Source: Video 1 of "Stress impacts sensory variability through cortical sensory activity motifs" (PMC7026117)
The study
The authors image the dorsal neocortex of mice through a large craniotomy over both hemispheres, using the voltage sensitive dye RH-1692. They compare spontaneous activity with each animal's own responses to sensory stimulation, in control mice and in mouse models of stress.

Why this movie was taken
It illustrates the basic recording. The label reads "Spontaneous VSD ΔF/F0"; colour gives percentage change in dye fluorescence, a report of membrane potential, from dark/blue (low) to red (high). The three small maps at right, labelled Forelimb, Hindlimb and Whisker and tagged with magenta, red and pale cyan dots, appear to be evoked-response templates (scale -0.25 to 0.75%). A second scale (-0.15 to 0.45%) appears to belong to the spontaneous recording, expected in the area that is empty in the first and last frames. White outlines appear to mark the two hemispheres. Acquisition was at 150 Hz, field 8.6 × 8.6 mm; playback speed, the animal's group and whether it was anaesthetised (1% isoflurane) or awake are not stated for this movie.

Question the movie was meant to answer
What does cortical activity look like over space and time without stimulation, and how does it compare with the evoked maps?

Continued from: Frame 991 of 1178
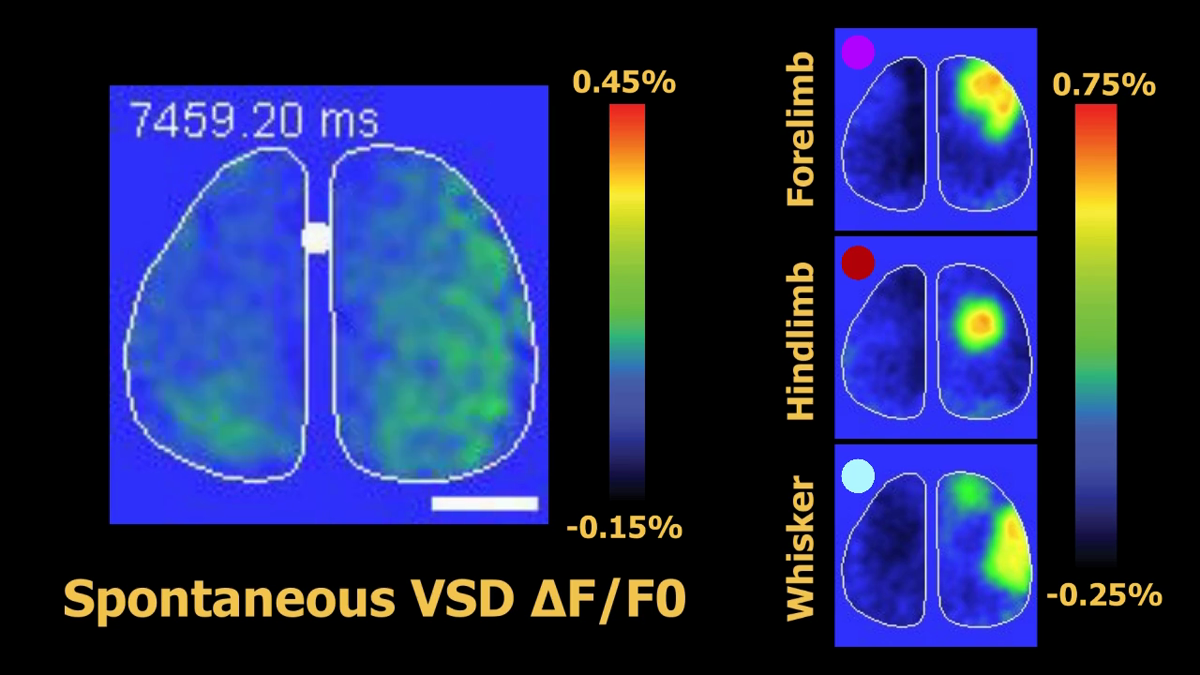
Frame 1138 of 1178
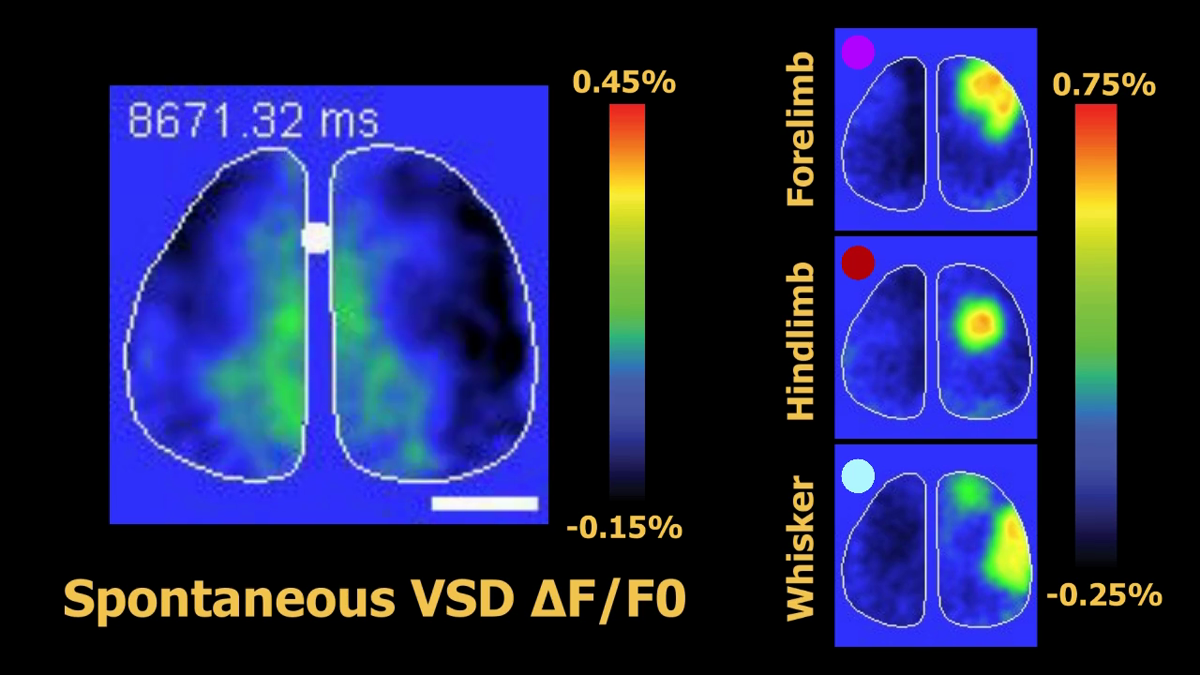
The cortex passes through about a second of quiet, then leaves it through posterior and midline cortex. The weak activity at 7459 ms collapses into a bilateral trough by 7659 ms, which becomes shallow near 7872 and 7992 ms and deepens again near 8192 ms, with no wave between. Both lows are deepest laterally and lie one rhythm cycle apart, so breathing-linked movement or blood-volume change explains much of this alternation. At 7992 ms the rhythm's high phase leaves a lateral strip shaped much like the whisker map, but without a clear frontomedial partner and untagged, a warning that this shape can arise without barrel cortex activity.

By 8471 ms medial and central cortex is lower still, although the lateral cortex is not. As before the onsets at 2644 and 5608 ms, this late medial deepening fits withdrawn thalamic and recurrent drive better than adaptation.

A faint posterior focus opposite the templates, probably medial visual cortex, stands out by 8458 ms from still-low midline cortex. It reaches retrosplenial cortex and gains a partner across the midline by 8538 ms, and by 8671 ms roughly 0.15–0.2% depolarization lines both sides of the midline forward to cingulate cortex, again stronger opposite the templates. Visual cortex may therefore have led, though the route is unresolved. Lateral sensory cortex stays low, so no template is matched.

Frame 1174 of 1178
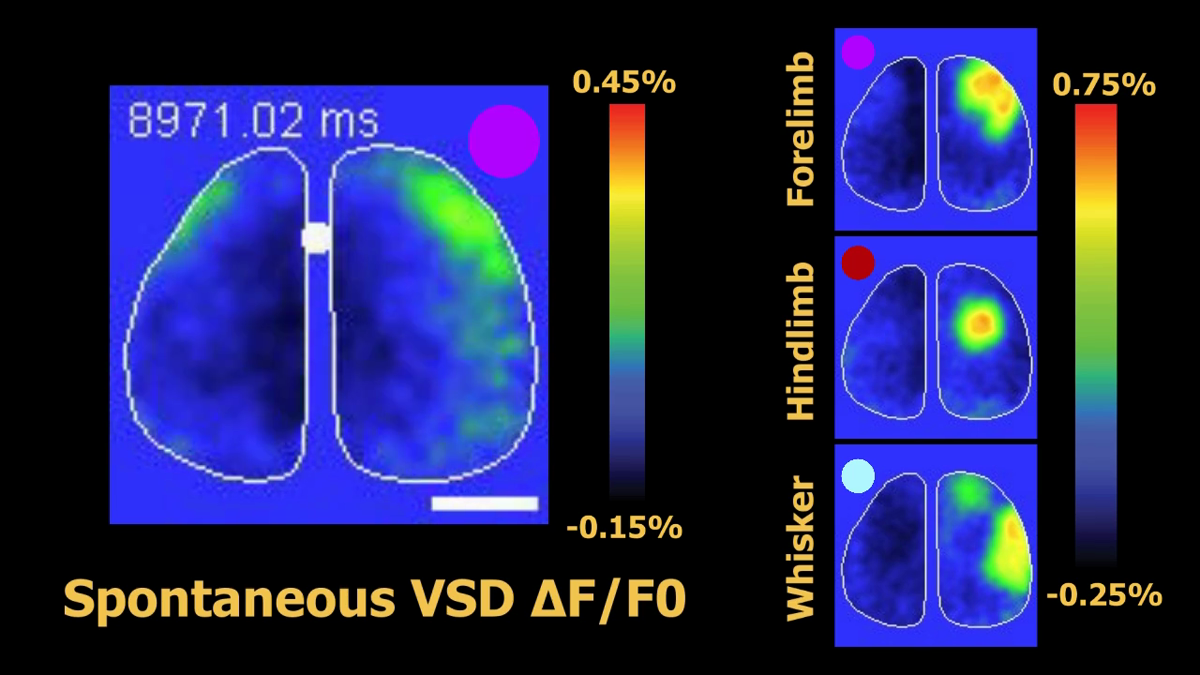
The midline onset becomes a global wave, the strongest of the recording, that crosses the cortex and shuts down medially, after which forelimb territory depolarizes on its own. By 8738 ms, within 67 ms, frontal and central cortex are depolarized on both sides around mirror-image central-lateral gaps. The gaps fill by 8771 ms, and at 8791–8805 ms central somatosensory cortex on both sides peaks near 0.35–0.4%, while posterior midline cortex is already weaker. The hindlimb tag begins at this peak, but the focus is broad and has a nearly equal mirror partner. At 8838 ms the late-filled region opposite the templates holds that side's maximum, supporting the idea that late-recruited sensory cortex outlasts areas that adapted first.

By 8938 ms midline cortex is lowest, probably from adaptation and lost synaptic drive. An anterolateral focus, faint at 8924 ms, grows to roughly 0.2% by 8971 ms with a smaller partner opposite. Growth during shutdown suggests renewed local or thalamic drive rather than a simple remnant. It overlaps the forelimb template well. The lateral strip behind it fits the margin rhythm's high phase, but the focus is much stronger than that rhythm usually makes this territory, so movement can explain only part of it.

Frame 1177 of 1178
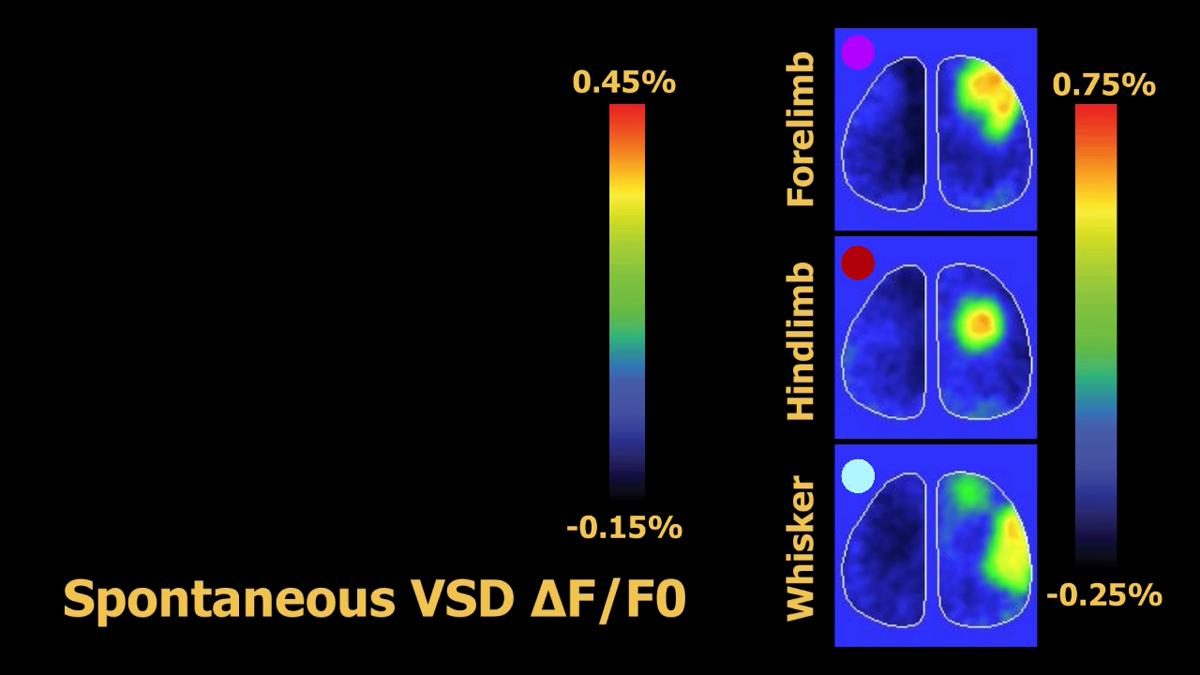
Forelimb territory stays depolarized through the last recorded moment, while medial cortex remains in its trough. Between 8971 and 8991 ms the anterolateral focus holds at roughly 0.2%, with its smaller partner opposite, and medial cortex is as low or slightly lower. Sustained local or thalamic drive could hold the focus up while adaptation and lost drive keep the midline quiet. However, 20 ms is too short to exclude slow movement at the margin. The recording then ends, so the empty area is not silence and the focus's fate is unknown.

Across about 9 s, this cortex alternated between quiet phases and bilateral waves, often entered through midline or frontal cortex. Patterns resembling all three templates appeared without stimulation, as waves began, peaked or retreated. They were weaker than the evoked maps, and usually broader or bilateral. A regular half-second rhythm along the template side's lateral margin, probably breathing-linked, overlies this activity and exaggerates lateral highs and troughs. Spontaneous activity therefore probably reuses sensory circuits within a wider network, though resemblance alone does not show that the same inputs drive them.

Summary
Neurons of the dorsal neocortex share recurrent, callosal and thalamic excitation, and RH-1692 reports their summed, probably mostly subthreshold, depolarization. Over about 9 s this cortex alternated between quiet phases and waves across both hemispheres. Broad depolarization was seen near 280–480, 900–1030, 2710–3060, 3600–3660, 4630–4930, 5740–5940, 6290–6360, 7260–7400 and 8740–8860 ms. Most waves collapsed within a few hundred milliseconds into bilateral lows. Adaptation and lost synaptic drive probably both contribute, but two other sources matter. The template side's lateral margin swings regularly every 0.49 s, a rate in the breathing range of anaesthetised mice (PMC10911610), and its low phase also dips lateral cortex opposite; it deepened troughs such as those at 2264, 4209 and 6174 ms. The signal also holds little fluctuation slower than about 0.4 Hz, as if filtered; related work filtered spontaneous recordings at 0.5–6 Hz (PMC6814845), which would itself add undershoot around waves.

Waves entered by different routes. Probable retrosplenial cortex rose early near 47, 766, 3243, 4462 and 6174 ms, probable medial visual and retrosplenial cortex near 8460 ms, and frontal cortex near 2631, 5574 and 7173 ms. Barrel cortex contained the leading focus from 3443 ms. Central-lateral sensory cortex often joined late and outlasted medial cortex.

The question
The movie answers partly. It shows clearly that unstimulated cortex produces recurring, mostly bilateral waves separated by quiet, with regional onsets and retreats. Compare the quiet at 2044 ms (frame 340), the trough at 4209 ms (frame 601) and the retrosplenial rise at 6174 ms (frame 838).

All three templates had tagged spontaneous counterparts: whisker at 180–280, 3510–3610 and 5941–6047 ms; hindlimb at 2831–2990, 4762–4928, 6394–6487 and 8791–8871 ms; forelimb at 533–599, 1066–1186 and from 8938 ms to the end. The forelimb focus near 1146 ms is among the closest; hindlimb episodes were the broadest. All were weaker than the evoked maps, though in related work evoked maps are averages of ten trials (PMC6814845). One animal, static templates and no displayed match score cannot establish how often such matches exceed chance, or any effect of stress.

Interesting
1. Retrosplenial onsets were repeatedly stronger opposite the template hemisphere, and the partner's delay, where measurable, was about 7–30 ms. This could mean unequal hippocampal-system or thalamic drive with callosal relay. I am fairly sure of the pattern but not the cause, because that side's retrosplenial signal is also larger during global waves, as uneven staining or exposure would make it. Test it with repeated recordings across animals, hippocampal electrodes and callosal silencing.

2. Central somatosensory cortex filled last and often outlasted medial cortex, as at 2731–2930 and 8738–8838 ms, so a global wave could pass through a hindlimb-like shape. Local adaptation may set each area's active time. I am moderately sure, because the waves near 3776 and 7393 ms retreated differently. Test it by measuring onset and duration pixel by pixel, with intracellular recording and interneuron silencing.

3. There may be two kinds of low signal. Lateral lows follow the 0.49 s rhythm and are probably breathing-linked. Medial lows at 2577, 5528 and 8471 ms do not follow it, and onsets came at about the same time or within 100 ms. Withdrawn thalamic drive could hyperpolarize neurons and prime the next wave, but filtering in both time directions could also deepen the signal before a wave. I am sure of the rhythm and unsure of its source. Test it with respiration and pulse records, dye-insensitive reflectance, unfiltered data and thalamic recordings. All whisker and forelimb tags fell in the rhythm's high half, so template matching should be repeated with it removed.

